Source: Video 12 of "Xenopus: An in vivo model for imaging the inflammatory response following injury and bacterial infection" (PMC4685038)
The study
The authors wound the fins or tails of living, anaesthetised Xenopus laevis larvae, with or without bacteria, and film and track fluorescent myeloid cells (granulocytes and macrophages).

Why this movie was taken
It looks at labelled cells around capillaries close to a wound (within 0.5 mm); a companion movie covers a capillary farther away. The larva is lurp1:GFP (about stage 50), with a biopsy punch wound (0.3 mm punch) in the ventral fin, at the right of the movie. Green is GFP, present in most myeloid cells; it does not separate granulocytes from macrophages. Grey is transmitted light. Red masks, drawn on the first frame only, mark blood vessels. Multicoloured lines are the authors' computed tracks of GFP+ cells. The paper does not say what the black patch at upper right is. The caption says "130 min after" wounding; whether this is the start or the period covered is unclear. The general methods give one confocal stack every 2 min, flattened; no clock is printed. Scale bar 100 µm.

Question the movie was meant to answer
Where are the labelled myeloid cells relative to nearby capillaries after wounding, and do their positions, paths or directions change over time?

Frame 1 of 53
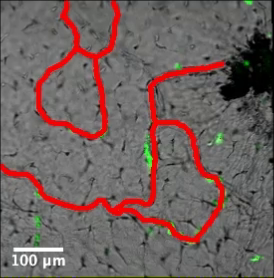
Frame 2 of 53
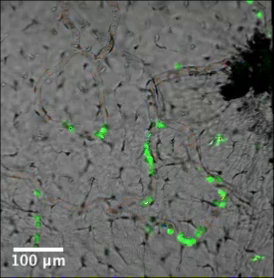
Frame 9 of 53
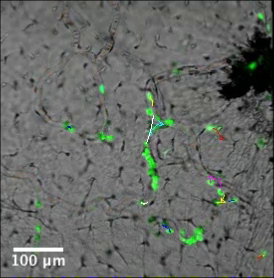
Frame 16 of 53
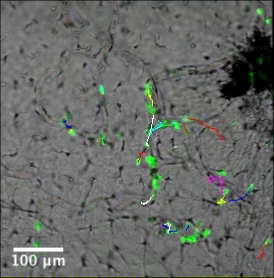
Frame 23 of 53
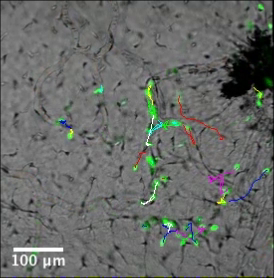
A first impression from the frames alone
The 'retreating' matrix cell begins as a two-lobed signal that splits into bodies moving in opposite directions. In frames 1-9 the GFP+ signal has two lobes or a satellite. From about frame 11 there are two separate bodies: the tracked one moves toward the capillary, while a fainter untracked one moves the other way, toward the wound, covering about 55 µm by frame 24 at a similar pace (about 4 µm per frame). The automatic track follows only one, so the local picture looks like pure retreat. Two touching cells repelling each other, a division, fragmentation, or two overlapping cells obeying different cues could all explain this.

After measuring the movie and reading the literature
Two passing immune cells, probably not one splitting
In one event near a tadpole wound, what looked like an immune cell splitting in two is best read as two separate cells passing each other: a thin one heading to the wound, and a bright one that briefly reaches both ways, turns back, and later appears to loop round toward the wound again.

Three decisive tests cannot be run on this file: depth, identity of the faint cell while hidden, and cause. This is one pair in one movie.

The first reader saw one two-lobed GFP signal split into two bodies going opposite ways. The ending is right: from frame 11 a faint untracked body goes 56.5 µm toward the wound by frame 24, at about 4.3 µm per frame, while the red-tracked cell goes the other way. The beginning is probably wrong. In frame 1 a thin refractile body already lies on the capillary side of the bright cell, 23 µm from it, with contrast of 98-133 in frames 1-4 against 28-42 at those places later. Followed as one cell, it closes to 6.5 µm at frame 7 and leaves on the far side, with no reversal in 21 of 21 steps.

Several measurements weaken this. Positions in frames 1-9 were placed by eye. The body's early GFP is not separable from the bright cell's blur. Its largest step, 11 µm, falls where it is hidden. I put two pre-existing cells at 87%. Division and shedding fit worse; mutual repulsion also, as one partner is not seen to reverse.

The two lobes belong to something else. In frames 2-5 the bright cell appears to push out a wound-ward arm holding up to 46% of the regional signal, which empties by frame 7 while the opposite arm fills, at nearly constant total. This resembles a forked leukocyte front losing an arm, though two bright cells merging is not excluded. Forked cells are also visible in the laser-wound movie, and the behaviour is known in neutrophil-like cells and zebrafish neutrophils near wounds.

The tracked cell does not purely retreat. After frame 27 what is probably the same pale body turns back toward the wound side and from frame 34 receives a cyan track. Fig. 7D draws two unlinked tracks and none along the passing cell's route. So at this spot the tracks miss a wound-ward cell and probably cut one looping cell in two. How often that happens elsewhere was not counted.

Whether the passing cell caused the turn is untested. In the infected-wound movie reversals were not commoner near neighbours (19% against 18%), a weak test. If this movie shares Video 11's 40 s interval, the passing cell moves about 6.6 µm/min, ordinary for Fig. 7I. This is a corrected reading of an ordinary event, not new biology.

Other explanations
1) Repulsion of touching cells: S shows no reversal in 21 sampled steps (early ones by eye), so mutual rebound is disfavoured. One-sided redirection of A stays open: its upper-left lobe grows in frames 4-6 as S arrives. Against it, A's lost arm is on the side away from S and A moves toward the side S came from. mmc14 shows no excess of reversals near neighbours, but the interval is wide, contacts are merged by the mask, it is an infected wound and there was no positive control. About 12%, untested.
2) Swap: the early refractile body is a GFP-negative cell or matrix feature that fades, and the later faint body comes out of A or from another depth. For: early GFP unresolved, hidden for two to three frames. Against: nothing remains at the old places and the look and heading match. About 8%.
3) Fragment or trail shed by A: needs the swap; the later body travels over 55 µm alone with a refractile outline. About 3%.
4) Division: no rounding or equal daughters seen; no nuclear label. Under 2%.
5) A's two lobes are two bright cells that then overlap: constant total and the lobe vanishing within about 2 frames favour one cell; lines hide the bridge. About 15%, independent of the main claim.
6) Drift or codec artefact: neighbouring matrix marks stay put over frames 1-16; rejected as the cause of separation.

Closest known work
Nearest: PMC12880755 (opened): branched zebrafish neutrophils migrating to a fin wound; the model includes wrong-arm choices and turning back at junctions. Same: in vivo fin wound, branch choice, reversal. Differs: zebrafish, no crossing cell.
PMC10150694 (opened): neutrophil-like cells split their front into competing arms and one retracts; cites in vivo zebrafish and mouse cases. Differs: HL60 cells in microchannels.
PMC3401556 (opened): review; neutrophils oscillate between wounds and vasculature. Same: away-then-back. Differs: zebrafish.
PMC4398973 (opened): fly hemocytes repel on collision with changes synchronized in both partners. Differs: here one partner is not seen to reverse.
PMC6049032 and PMC9225946 (search abstracts only): limits of leukocyte tracking software; search-and-run turning.
Left as new: only one Xenopus example of these known behaviours, and the note that the published tracks here miss one cell and probably cut another in two.

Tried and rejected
Automatic search for the refractile body by blue-channel peaks locked onto static texture after frame 3; frames 1-9 were then placed by eye, with kymograph and local contrast as partial checks. Checks failed on an import. GFP thresholding alone merges A and S before frame 10, and the profile from S to A shows no separate GFP peak in frames 1-3: both are against a resolved second GFP+ cell early on. Reversal-near-neighbour test in mmc14 found no excess. No null test for crossings, and no systematic search for crossings in other movies, was done.

